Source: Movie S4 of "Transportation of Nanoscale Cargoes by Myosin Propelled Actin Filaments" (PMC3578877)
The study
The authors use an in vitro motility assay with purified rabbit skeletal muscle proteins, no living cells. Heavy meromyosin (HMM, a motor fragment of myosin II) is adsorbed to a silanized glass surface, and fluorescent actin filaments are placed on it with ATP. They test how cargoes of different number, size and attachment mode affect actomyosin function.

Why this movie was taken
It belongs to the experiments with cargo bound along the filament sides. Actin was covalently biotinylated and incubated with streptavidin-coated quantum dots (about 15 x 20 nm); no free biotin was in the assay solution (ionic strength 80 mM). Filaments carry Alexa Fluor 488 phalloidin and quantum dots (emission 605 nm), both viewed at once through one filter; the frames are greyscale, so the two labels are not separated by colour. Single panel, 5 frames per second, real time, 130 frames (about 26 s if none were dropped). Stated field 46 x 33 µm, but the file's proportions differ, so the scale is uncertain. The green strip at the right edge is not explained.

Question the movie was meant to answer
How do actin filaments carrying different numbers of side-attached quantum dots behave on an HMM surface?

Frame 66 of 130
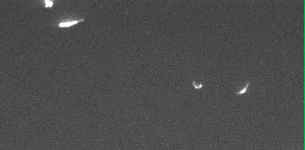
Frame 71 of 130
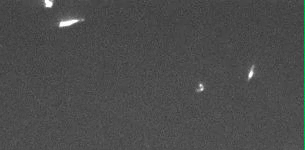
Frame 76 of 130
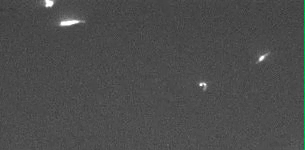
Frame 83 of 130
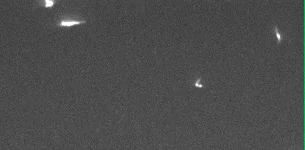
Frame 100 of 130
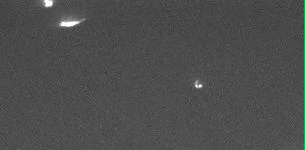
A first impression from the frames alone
Abrupt stall of the creeping structure coincides with its front losing alignment, swinging, then locking at a new angle. Seen in frames: until about frame 66 the thin front stays roughly in line with the body and leads it. Then the body stops almost completely. The front flattens, points to one side by frames 78-82, flicks to the other side by frame 85, and remains angled there to the end. Inference: during creep the lightly loaded front may be the main engine, kept straight by tension while it tows a passive, dot-covered body. At the stall this tension is lost, the tip swings thermally, and heads then catch it at an angle from which they cannot tow. Alternatively, the body catches first and the tip buckles against it. A tip held for about 9 s is hard to explain by free thermal motion alone.

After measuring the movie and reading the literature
Overloaded actin bundle stops, then its tip bends
In one slow, heavily dot-coated actin structure the thin tip stayed in line for about a second after the rear stopped, then bent to one side, snapped to the other and stayed there, which fits ordinary pinning, although a slight turn of the front just before the stop leaves the cause open.

The bright, slow object at top left is a clump the authors call 'presumably, two cross-linked filaments' with more than five quantum dots. It creeps at 0.48 px per frame, thin end leading, while a lightly loaded neighbour moves about 4 px per frame.

What could not be tested comes first: which part was held, by what, and whether the front pulled the body. The body is saturated, dots and actin share one channel, and there is one event.

The reader's description holds. The rear stops at frame 65.5 (64.5-66.5). The tip first leaves alignment clearly at frame 72, at five of five thresholds. It points to one side through 82, flips by 84, and stays about 18 deg off the body for the last 9 s. Drift, repeated frames and frozen blocks do not explain this, though a codec refresh blurs the first flip by a frame or two.

The cause is less clear than I first wrote. In favour of the body catching first: tip and body remain in line for six frames after the rear stops, the front pivots while the rear is fixed, and the body slips forward 1.3 px as the tip bends. Against it: the front begins a slight turn at about 63-65, just before the stop, and tip angle starts to fall at 70, before the slip. A leading end often turns before its tail, so this need not be causal, but 'rear first' is not shown. The slip may also be recoil. I put body-first pinning at 55% and front-first at 25%.

Thermal swinging is unlikely in frames 72-82, since the tip keeps to one side for eleven frames and is mostly no wider than before; yet width is mixed in 72-76 and the jumps at either end are fast. The late steady angle does not prove capture: its scatter equals that during creep, the tip is slightly wider, and exposure averaging could hide motion. Much of the new relative angle is body rotation; the tip's own heading changed about 11 deg.

In S1, one filament has a fixed body and an arm swinging through about 111 deg, so a held body with a mobile end is not special to this clump. None of five opened movies showed another stall with a tip bend, but most cannot test it.

The paper proposes cargo trapping and all-or-none inhibition. Figs 2, 3, S4 and S5 do not show the sequence. Pinned filaments that rotate or beat are known (PMC12056559). What remains is one time-resolved example of a familiar kind. Repeated stalls with unsaturated bodies and separate label colours would decide the order.

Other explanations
1. Front first: a turn or catch at the front leads to the stall, including the reader's towing front. FOR: front turns 0.5-2.5 frames before the rear stops; tip misaligns just before final arrest. AGAINST: tip and body stay in line until 72, and a leading end normally turns before its tail in any gliding filament, so the early turn need not be causal. Tension was never measured. 25% for front first in any form; about 10% for towing as stated.
2. Thermal swing in frames 72-83. AGAINST: tip stays on one side for 11 frames, and across-tip width in frames 77-82 is 1.04-1.07 px against 1.05-1.13 before. FOR: the two large changes are fast (71-72, 82-84), width in frames 72-76 reaches 1.24 at the inner position, and lag-1 autocorrelation is only 0.29. Millisecond relaxation is from established mechanics with an uncertain scale. 15%.
3. After 84 the tip is free but time-averaged round a bent exit direction. FOR: width rises to 1.10-1.31 px; angular scatter is unchanged from creep, so it cannot tell held from averaged. AGAINST: less broadening than my estimate of 0.8 px added. 35% for this phase.
4. Tip dot lost: tip brightening of up to 1.3-1.4x in frames 35-62 is not seen later; blinking fits as well. 10%.
5. Codec or drift: under 5% for the whole sequence.

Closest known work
Nearest opened: PMC12056559 (passages): simulated actin pinned at one end on motors, including 1 um filaments, with fluctuation, rotation and beating; it cites experiments in which pinned filaments beat. Same: motors bend and reverse the free part of a held filament. Differs: single simulated filaments with a permanent pin. Left as new: only the frame-by-frame order in one creeping, dot-loaded clump (slight front turn, rear stop, delayed tip bend with a slip, reversal, steady angle).
PMC3578877 (source, opened in passages): names the clump and the trapping idea, not this sequence.
PMC5524339 (abstract only): a trace of non-motile myosin makes actin move intermittently; no tip shape in the abstract.
PMC6494787 (opened around keywords): dead heads; only the reference list matched.

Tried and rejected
Drift, duplicate frames, frozen blocks and dropped frames do not explain the sequence. Thresholds: the stop and first large misalignment hold at 5 of 5, but they also showed the front turning before the stop, so my earlier 'rear first' claim at 75% was cut to 55%. My statement that no frame before 72 exceeded 8 deg holds only for one tip definition. Lag-1 autocorrelation in 72-83 (0.29) is too short a series to support motor drive. Pixel scale not settled. No earlier stall to compare: the 5-frame advance never fell below 1.3 px in frames 1-60. Not run: tip-level tracking of filaments in S2, S3 and S7; stall onset elsewhere.

